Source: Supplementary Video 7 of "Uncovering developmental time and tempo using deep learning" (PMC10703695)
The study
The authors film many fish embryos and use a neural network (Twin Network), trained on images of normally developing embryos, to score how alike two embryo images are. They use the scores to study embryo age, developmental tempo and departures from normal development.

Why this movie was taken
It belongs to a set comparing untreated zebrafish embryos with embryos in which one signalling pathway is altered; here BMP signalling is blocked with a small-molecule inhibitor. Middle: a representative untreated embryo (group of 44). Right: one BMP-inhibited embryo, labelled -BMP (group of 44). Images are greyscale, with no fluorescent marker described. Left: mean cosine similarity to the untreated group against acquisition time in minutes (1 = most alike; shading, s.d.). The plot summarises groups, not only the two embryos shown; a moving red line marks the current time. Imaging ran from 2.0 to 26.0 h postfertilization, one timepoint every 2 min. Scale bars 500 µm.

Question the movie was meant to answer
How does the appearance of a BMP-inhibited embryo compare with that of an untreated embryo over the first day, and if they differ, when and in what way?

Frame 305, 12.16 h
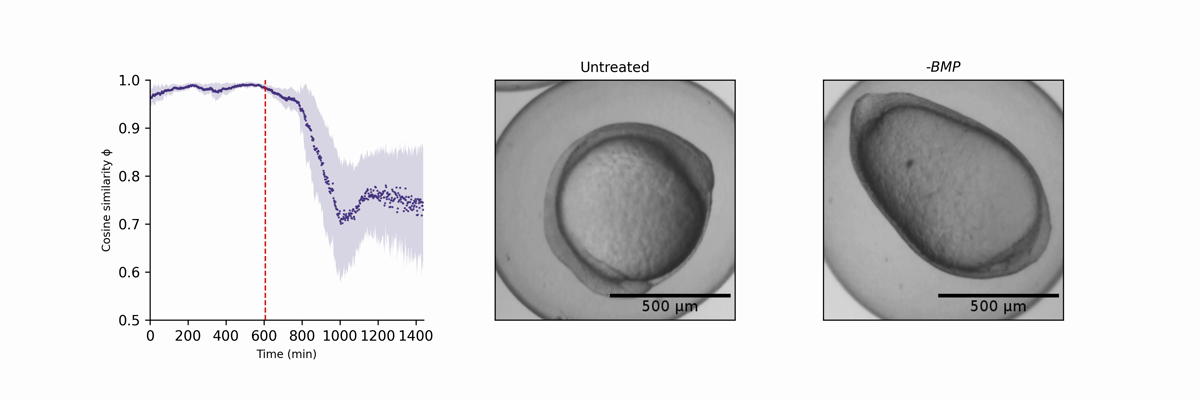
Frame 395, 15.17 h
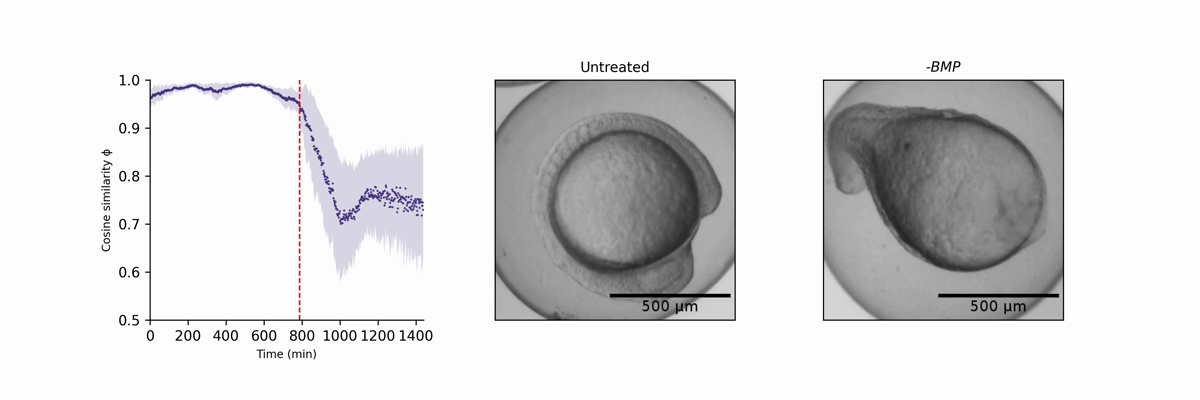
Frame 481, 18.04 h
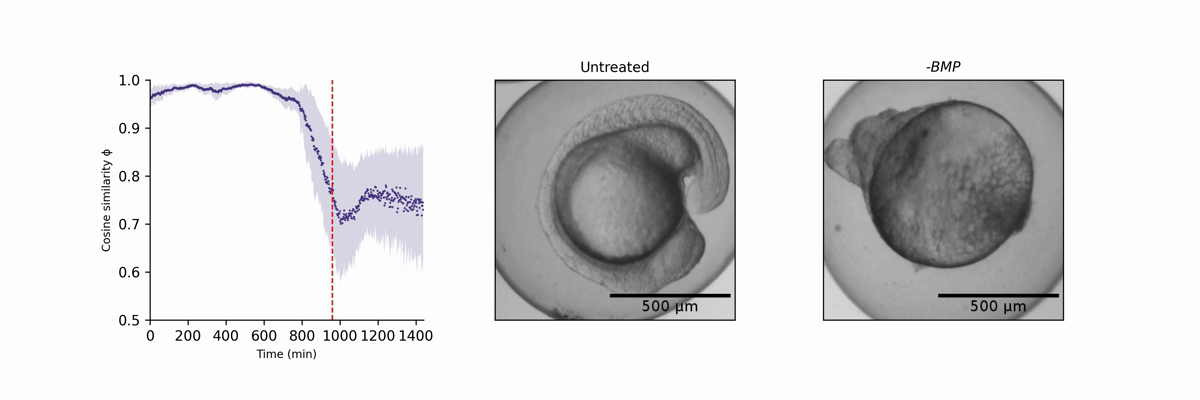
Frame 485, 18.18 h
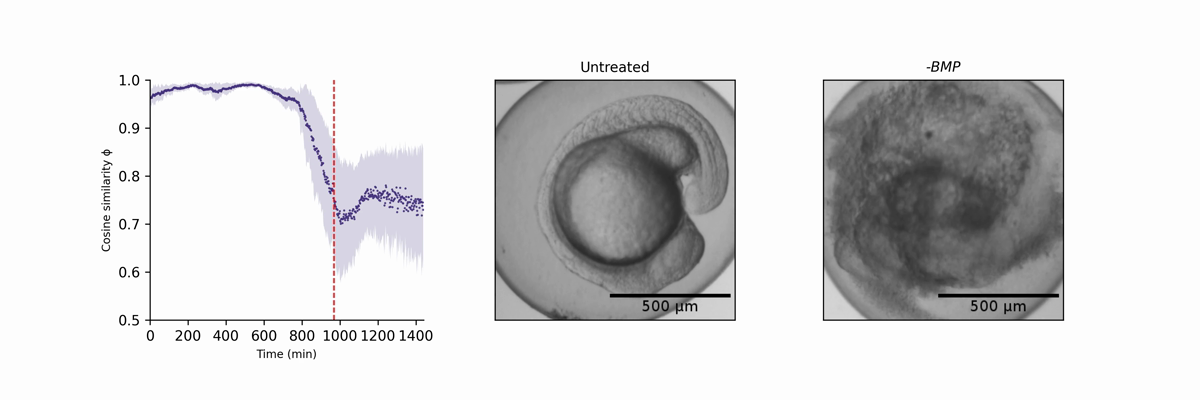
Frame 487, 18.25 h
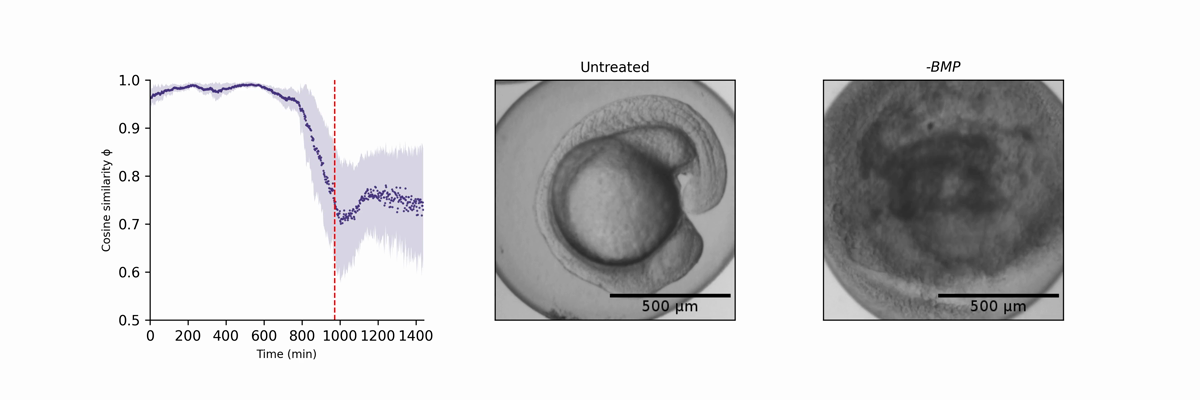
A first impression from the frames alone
A pale knot on the flank slides tailward and thick tissue withdraws behind it, before the yolk bursts. Seen: a small pale knot or notch sits about midway along the flank at 13.63 h and can be followed at 14.33, 15.00, 15.17, 15.70 and 16.37 h. It moves toward the tail by roughly 150-200 µm (my estimate from the scale bar) while a fixed dark mark, probably on the chorion, stays put. The front edge of the yolk retreats much less, so the gap between knot and head end widens. From 15.7 h only a thin layer is visible ahead of the knot, and bunched tissue lies behind it. Inference: the knot may be the free edge of a sheet, or of axial tissue, that has torn or detached and is drawing back. That would favour tissue slipping off the yolk, which the notes left open at 18 h. Loss of this covering could also let the yolk round up and leave it unsupported hours before it bursts. In established work, bmp7a mutant rupture is linked to somites fusing ventrally (PMC8964609); a slow tissue retraction first would be a different or additional route.

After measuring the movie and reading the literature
Pale blister rides tailward; no tear seen
In one zebrafish embryo with BMP signalling blocked, a small pale spot on the flank moves about 0.2 mm toward the tail together with nearby tissue, probably as a blister in a continuous coat rather than a torn edge, although the movie cannot rule out a tear in a deeper layer.

A membrane marker would be needed to tell a blister from a torn edge, and the movie has none. What follows concerns one knot in one embryo.

The knot is real. It appears near 13.1 h as a small pale lens on the upper flank of the BMP-inhibited embryo. From 13.67 to 16.0 h it travels about 190 µm toward the tail, then stalls. A dark mark, probably on the chorion, hardly moves along that axis. The yolk front shifts only about 15 µm, so the gap between them grows from 219 to 379 µm. The first reader's description and size estimate hold.

The torn-edge reading is weaker. Two independent tracks ahead of the knot move the same way, by 191 and 144 µm. At 13.2-15.2 h both flanks move toward the tail, which in-plane rotation would not do. The outline ahead looks continuous. The simplest account is a blister carried by a moving coat as yolk leaves the tail cone and rounds up. Some measurements go against this: flow windows farther ahead are still or point the other way early on, and one near the knot points the other way later. Edges there are smooth, and a tear in a deep layer could be missed. I give the blister 65% and a torn edge 25%.

Among four other movies, none has a tracked knot. The swirl mutant shows two-sided convergence, weakly and later. C5 shows tailward flow on one flank, C4 could not be measured, and the milder C3 embryo also has some late tailward flow. By eye, coat sliding or bunching occurs in three of the four, and none of the four has burst by 25.9 h. Sliding is therefore not sufficient for bursting in the embryos seen; whether it contributed in the one that burst is untested. In that embryo a granular patch spreads at the former head site before the break at 18.07 h, but the rupture site was not located.

The source paper uses these embryos to test a similarity score; neither the passages searched nor the two figures of this experiment describe the movement. The nearest paper opened states that expanded somites constrict and burst the yolk in swirl and somitabun mutants (PMC3907431); another reports somite fusion and rupture in bmp7a mutants (PMC8964609). What is left is a kinematic detail of a known process. Tracking several embryos with membrane and somite reporters would decide it.

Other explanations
(a) Free edge of a torn or detached layer drawing back: about 25%. For: pale notch, thick tissue behind, thin layer ahead, a growing gap to the yolk front, and wrong-direction flow windows ahead. Against: enclosed lens at the start, two independent tracks ahead move the same way, outline continuous to the eye. A deep-layer tear beneath an intact outer layer is not excluded. (b) Rolling or rotation: about 5%. In-plane rotation would move both flanks in the same angular sense, and they move oppositely; a roll about the long axis would not carry a feature along it. (c) Drift or cropping: about 2%; the mark is nearly fixed in x. (d) Debris or a surface cell clump: about 3%. Separate question, whether sliding causes the burst: not sufficient in the embryos seen, since 3 of 3 others with sliding or bunching are unburst at 25.9 h. This does not exclude a contribution in the one that burst. In that embryo a granular patch grows at the former head site from about 16.7 h; the exact site of rupture was not located.

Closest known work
PMC3907431 (opened) is the nearest: it states that in swirl/bmp2b and somitabun/smad5 mutants anterior somites expand, constrict the yolk and make it burst. Same: yolk constriction and bursting in severe dorsalisation. Differs: a background statement, no tracking. PMC8964609 (opened): bmp7a mutants are ovoid at 11 h, somites extend ventrally at 13-15 h, ventral somite fusion ruptures the yolk at 16 h. Same: shape and approximate timing. Differs: no flank movement in the passages read. PMC10250202 (EmbryoNet, opened): no burst or retraction in the passages returned. PMC2652113 (abstract only): margin constriction bursts the yolk during epiboly; another stage and gene. Left as new: only the tracked tailward movement of the coat and blister in one embryo.

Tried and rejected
Yolk-front column of a check locked on the panel border; redone in a check. The 'outer' column of a check failed (constant 236). Yolk-face tracks are unreliable (NCC as low as 0.37). Several flank tracks behind the knot merged, so their speeds are not used. C4 polar flow is unusable (crop jumps, correlations down to 0.13). The frame-difference burst test finds the burst in the main movie but is swamped by crop jitter in the other four, so their survival was judged by eye. The rise of anterior texture (3.5 to 13.4) is partly the rim entering the window and is not evidence. A check found nothing. Not run: layer thickness, tissue tracks in C5, C4 and the untreated embryo, and location of the rupture; the call budget is spent.

